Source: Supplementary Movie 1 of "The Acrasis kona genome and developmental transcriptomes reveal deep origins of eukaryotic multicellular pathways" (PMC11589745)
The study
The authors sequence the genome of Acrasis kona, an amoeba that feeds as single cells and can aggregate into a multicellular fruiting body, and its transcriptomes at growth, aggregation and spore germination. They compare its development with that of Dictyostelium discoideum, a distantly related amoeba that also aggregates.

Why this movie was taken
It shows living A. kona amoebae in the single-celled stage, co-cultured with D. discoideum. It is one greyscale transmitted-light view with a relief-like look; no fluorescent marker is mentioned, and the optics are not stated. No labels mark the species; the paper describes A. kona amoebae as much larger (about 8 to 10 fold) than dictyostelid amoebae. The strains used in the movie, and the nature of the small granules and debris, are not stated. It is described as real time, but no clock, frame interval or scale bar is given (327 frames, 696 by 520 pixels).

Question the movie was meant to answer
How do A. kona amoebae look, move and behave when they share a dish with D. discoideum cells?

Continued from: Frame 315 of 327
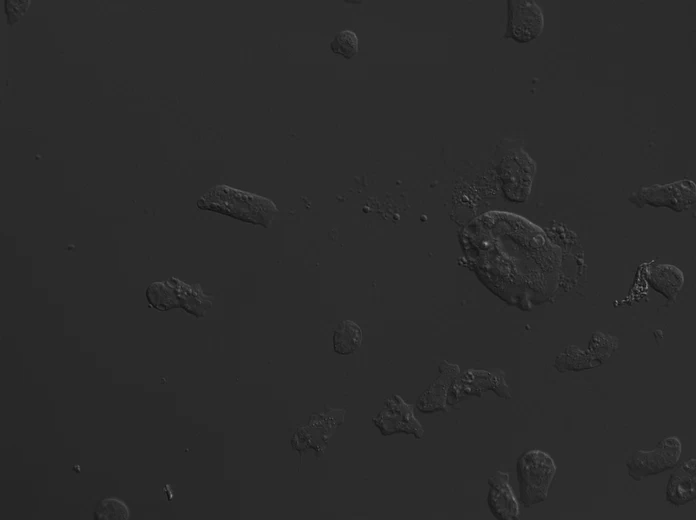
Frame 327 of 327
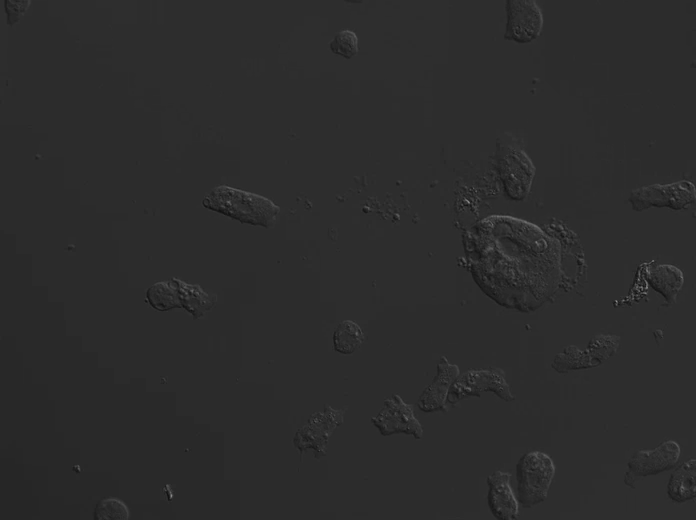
The large, probable Acrasis cell is rounding up rather than advancing: its upper left margin draws in while cytoplasm fills the lower margin, so the right-hand front hardly gains ground over the granule spray. Contraction at the old rear is probably still pushing cytoplasm, now toward the lower side. The knob there disappears gradually into a smooth edge. The small cell may now be completely overlapped, but it could also have been engulfed, or the knob may have been a bit of Acrasis margin; no enclosing vacuole distinguishes these. A bright body near the rear fades while the ring-like vesicle stays near the front, perhaps through turning or focus. The granules remain outside, so feeding is still unproven.

The formerly three-armed cell keeps crawling rightward, its rear gaining more than its front, so it shortens. A sharper border across the lower-left pair's waist further favours two apposed cells. The population ends as separate crawlers, without streams or mounds.

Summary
The large, probable Acrasis cell crawls by directing cytoplasm into one of several competing lobes, probably through actomyosin contraction, with actin assembly and adhesion helping. It is many-lobed at frame 1. It tries an upper left lobe by frame 31, then polarises right by frame 51 through granule-poor caps that later fill with granules. From about frames 78 to 138 it crawls steadily, leaving loose granules behind. Vacuoles at its rear vanish one by one (frames 70 to 72, 84 to 85, 132 to 134), probably contractile vacuoles discharging. It presses against neighbours, stalls near frame 171, and redirects downward by frame 188, then rightward by frame 252. Two neighbours touching it burst, a rounded cell between frames 239 and 240 and probably the bent cell between 272 and 273. Acrasis ends as a compact oval at frame 327.

The smaller, probable Dictyostelium cells reshape with slender, angular protrusions and mostly travel little. Touching groups separate again, without streams or mounds.

No clock is shown, so times are frame numbers. A small cell moving most of its length in 327 frames suggests time-lapse or slowly sampled frames: at ordinary video rates this would be far faster than Dictyostelium, whose bleb-driven speed can exceed 20 micrometres per minute (PMC12139777).

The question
The movie answers partly. The probable A. kona cell is about two to three times as broad as its rounded neighbours and granular, with prominent vacuoles (frame 1). It moves by blunt lobes (frame 51), covering nearly two of its widths overall, whereas the three-armed small cell advances about three-quarters of its length, mostly after frame 188. Acrasis neither avoids nor clearly pursues Dictyostelium: its front flattens against neighbours, divides around them and probably overlaps them (frames 138 to 252). Contact is not harmless to all of them. Of four neighbours closely touched, two burst, one is lost to view under or in the Acrasis margin by frame 327, and one crawls away; no comparable burst was seen among untouched cells. Feeding is not shown, because no phagocytic cup or enclosing vacuole is resolved and the spilled granules stay outside. Unlabelled species, one large cell and missing time and distance scales limit the answer.

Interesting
First, the two bursts (frames 239 to 240 and 272 to 273) leave similar rings of granules, both beside Acrasis. It could crush, injure or chemically lyse cells pinned at its edge, or these cells could be fragile for another reason. I am confident of rupture, moderately confident of the sources, and unsure of the cause. By contrast, the predatory amoeba Dictyostelium caveatum surrounds and ingests D. discoideum within minutes of contact (PMC1790701). Differently labelled species, a membrane-integrity dye and many contacts scored against untouched controls would test this.

Second, the rounded body below the bent neighbour is joined to it by a narrow neck at frame 51 and lies free by frame 99. The neighbour may have torn off a fragment or completed a traction-driven division, or a separate small cell may have been overlapped from the start, as curved outlines at frame 3 allow. I am confident only of the separation. A nuclear label would distinguish these.

Third, the blocked Acrasis front stalls, then a lobe escapes elsewhere (frames 163 to 188). Internal pressure may find the least-resisted edge, giving steering without chemical sensing. I am moderately confident of the redirection, but the mechanism is a guess. A related amoeba, Naegleria, crawls through narrow channels by blebs alone (PMC12687775), so inert obstacles in microchannels, with myosin inhibition and actin imaging, would test it.

